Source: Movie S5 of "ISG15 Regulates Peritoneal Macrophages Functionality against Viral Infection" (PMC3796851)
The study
The authors compare cells from normal mice (ISG15+/+) and mice lacking ISG15, a ubiquitin-like protein induced by interferon, and test what ISG15 does in macrophages, including during viral infection and in the handling of particles.

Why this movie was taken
It is one of a set comparing ISG15+/+ and ISG15−/− macrophages, with or without interferon. This one shows live resident peritoneal macrophages from ISG15+/+ mice, treated with type I interferon alpha (100 units/ml, 16 h) and then given 1 µm green fluorescent (GFP-labelled) latex beads, about 10 per cell. No virus is present. Single panel: grey is the transmitted-light image of the cells; green is the beads. Leica SP5 confocal, 20× objective. The printed clock runs from 0 to about 1 h 32 min over 112 frames, about 50 s apart (the caption says 2 h; the methods say every 10 min). Scale bar 75 µm.

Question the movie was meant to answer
Do interferon-treated normal macrophages take up the beads, and if so, how much and over what time?

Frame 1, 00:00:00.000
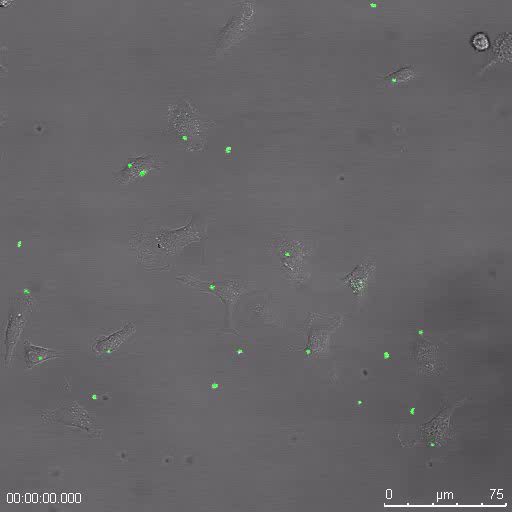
These resident peritoneal macrophages are professional phagocytes, attached to the dish and mostly spread or elongated, with thin lamellae and drawn-out processes; one cell is rounded and probably poorly attached. In macrophages generally, a particle binds surface receptors, actin pushes membrane around it, and the sealed phagosome moves inward and matures. Bare latex has no specific ligand, so scavenger receptors or adsorbed serum proteins probably mediate binding here. Sixteen hours of interferon alpha should have signalled through IFNAR and STAT1/STAT2 to induce ISG15, which can be conjugated to other proteins; the movie does not report ISG15 itself. It asks whether these primed, ISG15-competent cells capture beads, how many and how fast.

At clock zero, contact has already begun: roughly half the cells carry one or two bead signals over the body or at the margin, while several beads lie free between cells. Many signals are wider than a 1 µm bead, so they may be small clusters. One cell has fainter, granular fluorescence, possibly autofluorescence or out-of-focus beads. Visible beads fall well short of ten per cell, so many are probably still settling. Overlap alone cannot separate surface-bound from engulfed beads; beads moving with their cell would support firm attachment or uptake.

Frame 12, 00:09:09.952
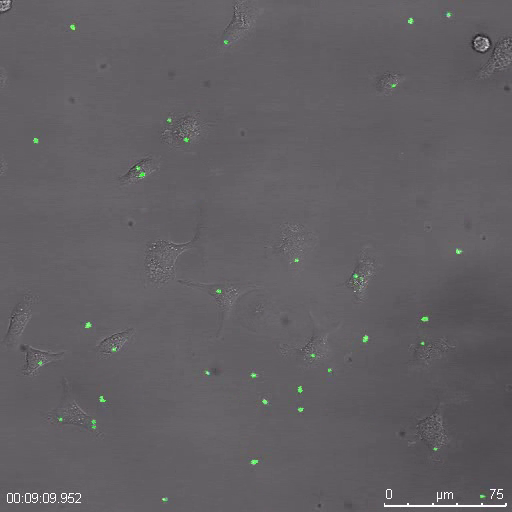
The macrophages are holding on to the beads they capture and, in several cells, drawing them inward. Free beads keep changing place, yet most cell-associated signals stay with their cell as it reshapes. The lower-left triangular cell gained about three signals within the first two minutes and kept them; the top cell acquired one at its narrow end soon after. Near the right edge, a bead first lying just outside the visible cell body came roughly 7 µm closer to it, as if tethered to a thin lamella or process and hauled in. In the small elongated cell with two signals, these converged. Retrograde actin flow on the surface or microtubule motors on a phagosome could each do this, so firm capture is supported but internalization is not proven.

Not every contact lasts: the bead at the far-left cell's tip was gone by 1 min 40 s. The large central cell remodels its lamella yet captures none, so uptake remains uneven, about one to three signals per bead-bearing cell.

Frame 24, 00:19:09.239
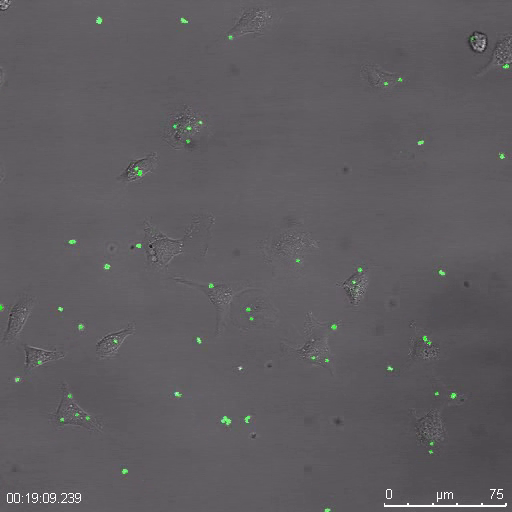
Capture has sped up: more macrophages now hold beads, and about half of the bead-bearing cells hold two to four signals. The granular upper-left cell adds a third by about 12 min and keeps it, while a further cluster only brushes its edge. The lower-left triangular cell catches a fourth on its upper process at about 14 min. The flattened, nearly transparent cell beside the three-armed one gains one by 14 min and a second by about 15 min, keeping both. Since free clusters keep arriving, the rise probably reflects bead delivery as much as faster uptake.

Inward transport is also clearer. On the small elongated cell near the right, a bead beyond its upper end moves about 9 µm to the cell margin between 15:49 and 19:09, probably carried by actin retrograde flow along a thin, barely visible process. In the lower-left triangular cell, paired edge signals separate and one shifts inward, as expected if engulfed, though surface transport remains possible.

The large central cell extends a ruffled lamella and develops round, bead-free vacuoles from about 14 min, perhaps macropinosomes. One bead now lies at its edge, but lasting capture is not yet shown.

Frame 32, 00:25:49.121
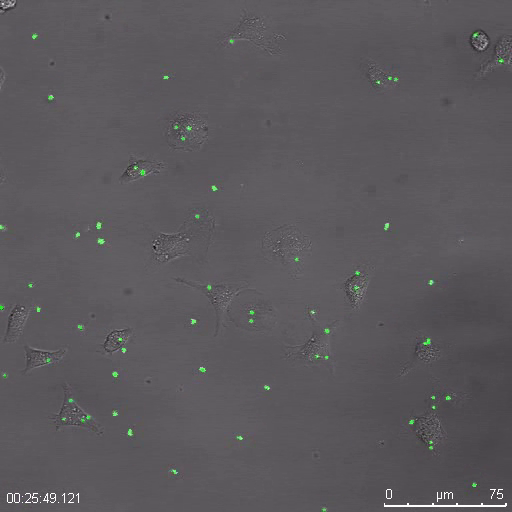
The macrophages are now keeping and centralizing beads more than adding new ones. The lower-left triangular cell holds all four signals, the granular upper-left cell its three and the flattened cell both of its two, while marginal beads move inward: the spread cell below and right of the centre draws its upper bead about 5 µm toward the body. Such steady, cell-by-cell inward movement fits actin retrograde flow or phagosome transport, and strengthens the case for uptake without proving it.

New capture continues singly. The upper-right cell catches a third signal at its tip by 24:59 and begins to pull it inward; the lower-right cell gains one at its left margin by the same time, and another sits just above it. Brushes with passing clusters do not last: the one at the granular cell's edge is gone by 19:59.

Clusters touching the large central cell's edge also leave, but a bead landing on its far lamella by 22:29 is still there over three minutes later, its first sustained attachment. Its vacuoles have become less prominent, as expected if macropinosomes shrink, though focus could contribute.

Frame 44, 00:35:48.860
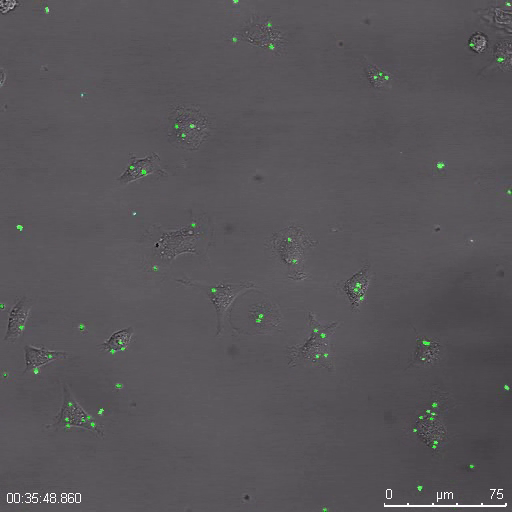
The macrophages have entered a phase of rapid loading: nearly every cell in view now holds beads, and the busiest hold six to eight signals. The lower-left triangular cell gains a signal at its right corner by 28:19 and another at its base by 30 min, reaching about six. The elongated cell at the far left catches its first lasting bead by 34:09, the spread cell right of centre adds a second by 32:29, the top cell adds two, and the small cell left of centre rises to three or four.

Thin peripheral membrane appears to act as a collecting surface. The lower-right cell gathers beads lying above it toward its body, and the spread cell below and right of the centre draws in a bead caught on its upper arm by about 8 µm. The large central cell moves its lamellar bead about 5 µm inward, while another beyond its opposite edge also approaches, probably on lamella too thin to see. Retrograde actin flow best explains this, with engulfment probably following as beads settle over cell bodies. The three-armed cell, by contrast, simply holds its single bead at the body margin.

Fewer free beads remain, consistent with capture, though drift also moves them.

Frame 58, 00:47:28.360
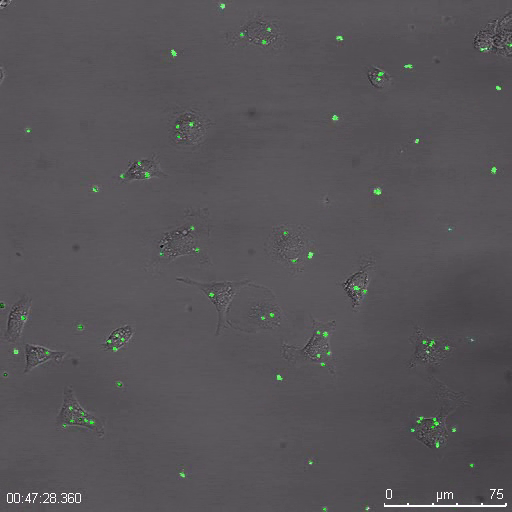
The macrophages keep capturing beads, but much of their activity is now consolidation. The top cell draws its three signals inward, the farthest by about 5 µm, and the far-left cell carries its bead to mid-body. The lower-right cell has pulled the beads above it onto its body. The large central cell, slow to start, has gained a second bead by 41:38 and hauled the one beyond its lower edge about 9 µm to its margin, leaving three in all. This supports the idea of collection by thin lamella, probably through actin retrograde flow.

The right-hand cell above the most heavily loaded one adds signals between 43:18 and 45:48. The flattened cell's pair separates, so those beads move independently, as separate phagosomes or surface attachments would. Not every contact holds: a cluster touching the base of the small triangular left-hand cell at about 36 min leaves, but that cell keeps the bead it has carried over its body since the start, while its shape changes repeatedly.

Free clusters are about as numerous as 12 min earlier, with several now passing at upper right, so capture is not visibly depleting the supply.

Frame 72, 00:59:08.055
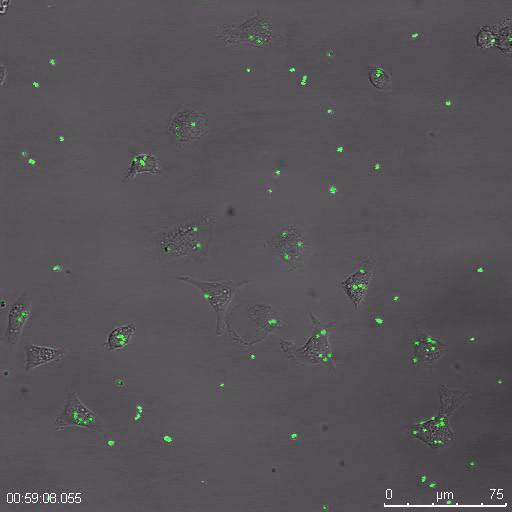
The macrophages are now mainly gathering captured beads toward their bodies, while adding new ones singly. The small elongated upper-left cell, beside the granular one, brings in a bead from its tip as the process retracts, clustering its signals over the body. The spread cell right of centre draws in the bead at its right edge by about 9 µm, roughly 6 µm of it relative to its other beads, fastest after 54:58, at up to about 2 µm/min. In other cells, actin retrograde flow carries surface-bound particles at similar rates, 1–5 µm/min [PMC2518865], so that is the likely cause. Clustering nearer cell centres would also fit dynein-driven phagosome transport, so uptake is increasingly likely, though still unproven.

The elongated cell near the right gains a bead at its upper end by 54:58 and keeps it, the far-left cell goes from one signal to two by 52:28, and the cell above the most heavily loaded one holds a new marginal bead from 57:28. The loaded cell pulls in its flanking beads and broadens its upper lamella, so a heavy load has not stopped protrusion. Uptake remains uneven: the three-armed and small triangular cells each still hold a single bead. The triangular cell's bead has dimmed, but beads stuck to the glass nearby dim too, so fading here means bleaching or focus, not loss. The flattened cell's pair has rejoined, so its earlier separation was reversible.

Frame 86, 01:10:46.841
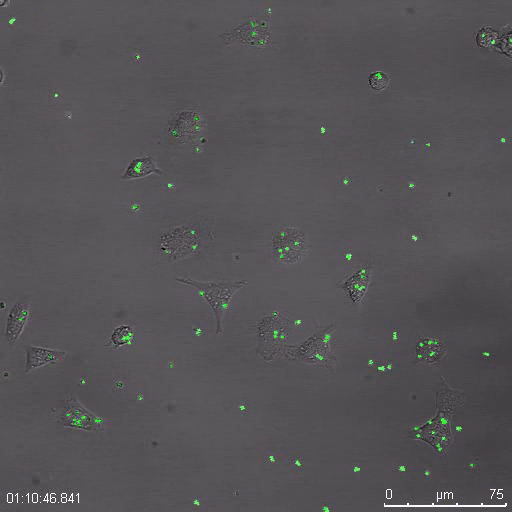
The macrophages are still loading beads while several pull in their margins. The spread cell right of centre keeps its three signals, captures more at its lower edge by 1:06:37 and holds five by 1:09:07, the newcomers now lying over its body as it becomes rounder. The flattened cell adds a lateral bead by 1:03:17 and keeps it, then retracts its broad ruffled lamella, mostly after 1:06:37. Weaker adhesion and actomyosin contraction probably drive this; bead load alone is a poor explanation, since the heavily loaded lower-right cell stays extended.

The upper-right cell rounds up with its beads still attached, showing firm association that survives a major shape change, though still not proving internalization. A bead reaching the three-armed cell's right arm by 1:09:07 is about 10 µm closer to the body 100 s later; this could be rapid surface transport or rolling before firm capture.

The small triangular left-hand cell shows capture by a thin process: a bead lands on its drawn-out tip at 1:04:57, about 9 µm from the one it already carries, and lies beside it over the body by 1:10:47 as the tip shortens. Both beads glow weakly but stay visible as dark spots in transmitted light, so the cell has doubled its load.

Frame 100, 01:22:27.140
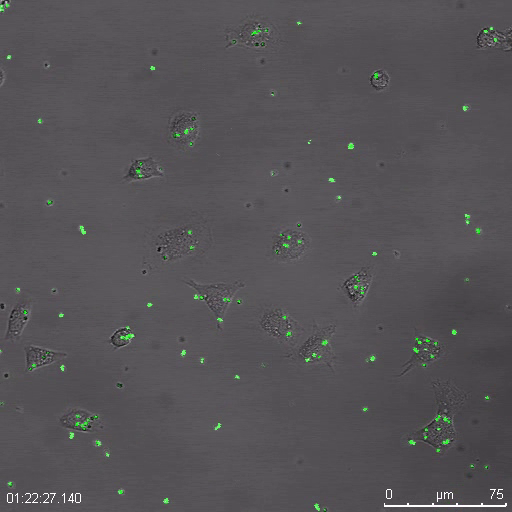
The macrophages keep loading beads while several remodel their shape, so carrying several beads does not stop motility. The cell above the most heavily loaded one rises from about six signals to eight or nine, mostly after 1:16:37. By 1:20:47 it also bears a forked process, reaching about 13 µm by the end; its body stays nearly in place, so this is probably actin-driven protrusion rather than a trailing retraction fibre. The large central cell stays spread and keeps its beads.

Captured beads still converge. In the elongated cell near the right, the upper pair moves steadily inward by about 6 µm and joins the others over the body, consistent with dynein-driven phagosome transport, although surface flow is not excluded. The lower-left cell narrows with its signals clustered together.

Capture remains selective or chancy: the rounded upper-right cell touches a bead at 1:14:57 but loses it by 1:16:37. Slow starters are catching up, however. The three-armed cell keeps its old left bead and adds a second signal beside the one hauled in along its right side by 1:15. The small triangular left-hand cell keeps its two dimmed beads, gains another at its base at 1:18:17 that is still there four minutes later, and a fourth beside it by 1:21:37.

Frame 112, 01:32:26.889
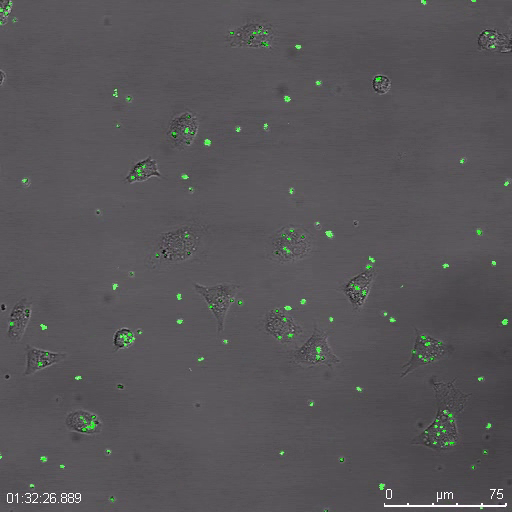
In this last interval the macrophages mostly hold and consolidate their loads, with a few uncertain new contacts. The most heavily loaded cell no longer has a cluster at the tip of its left process after about 1:24, and by the end about twelve signals lie over its body while its upper lamella stays spread. The neighbour above keeps about eight signals and its forked process. In the spread cell below and right of the centre, two separated groups converge over the body by 1:30:47, fitting inward transport of phagosomes, although surface flow remains possible.

Fleeting contacts and firm holds differ clearly: the three-armed cell drops clusters touching its left and lower arms at 1:22:27, and a bead under the spread cell at 1:29:07 soon leaves, yet the three-armed cell keeps its oldest bead and carries it along the left margin. Several long-held beads at left now look dark rather than fluorescent, as do beads stuck to the glass, so signal counts understate what those cells carry.

Over 92 minutes, then, these interferon-treated normal macrophages capture and retain beads progressively but unevenly, from a couple to about twelve signals per cell. Retention and clustering make uptake likely; whether interferon or ISG15 altered it needs the companion movies.

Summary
Resident peritoneal macrophages catch beads on their bodies, thin margins and processes, draw them inward and accumulate them. At 0 min about half carried one or two signals, and by 19 min about half of the bead-bearing cells held two to four. Between 26 and 36 min loading sped up, with six to eight signals in the busiest cells. From 47 min cells increasingly gathered their beads over the body while still adding more, and by 92 min the lower-right cell held about twelve. Marginal beads moved inward by 5–10 µm, at up to about 2 µm/min in one cell. That matches actin retrograde flow carrying surface-bound particles in other cells (1–5 µm/min, PMC2518865), perhaps followed by phagosome transport, although neither is labelled. Many contacts by passing clusters lasted under two minutes, but once a bead had stayed for a few minutes it was usually kept, even when caught at a tip or arm. Several cells rounded or retracted, yet others kept spreading. Bead delivery partly set the pace: free signals rose from about 8 to about 40. Interferon presumably induced ISG15 before the movie began, but its action is not visible here.

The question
Partly answered. Interferon-treated normal macrophages progressively capture and retain beads: one or two signals in about half the cells at 0 min, two to four in about half of bead-bearing cells at 19 min, more by 47 and 71 min, and about twelve in the best-loaded cell at 92 min. Others hold only a few, and accumulation shows no clear plateau. Retention during cell reshaping and gathering over bodies make uptake likely, but one transmitted-light view cannot separate engulfed from surface-bound beads. Signal counts are only approximate bead numbers: clusters merge, and beads in the left part of the field fade until they appear only as dark spots. Beads stuck to the glass there fade as well, so this is bleaching or focus, not digestion or loss. The matched ISG15−/− interferon movie shows only about ten fluorescent signals in the whole field throughout, few of them free, while dark bead-sized particles lie on its cells; the difference cannot simply be read as uptake. Whether interferon or ISG15 changes uptake needs per-cell counts that include unlabelled-looking beads and match delivery.

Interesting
1. Uptake is strikingly uneven. The three-armed and small triangular left-hand cells each held a single bead for more than an hour before adding others, while the lower-right cell loaded about twelve. This could reflect receptor level, maturation, interferon response or chance encounters. The difference is clear, its cause unknown. Test by counting contacts and captures per cell, then staining for scavenger receptors and ISG15.

2. Thin lamellae and processes seem to collect beads and haul them to the body, enlarging the capture area. The small triangular cell brought a bead from its tip to its body, about 9 µm, in six minutes, and the large central cell did the same across nearly invisible lamella. I am moderately confident. Test with a membrane dye and LifeAct imaging, inhibiting actin or dynein, and quenching outside beads to time engulfment.

3. Some bead-bearing cells round up: the upper-right cell and a small left-hand cell by 71 min, and the lower-left cell by 92 min. Membrane consumption, weakened adhesion or imaging stress could explain this. Rounding is clear, but a link to beads is weak because the heavily loaded lower-right cell stays spread. Test with bead-free and unilluminated controls, plus viability and adhesion markers.

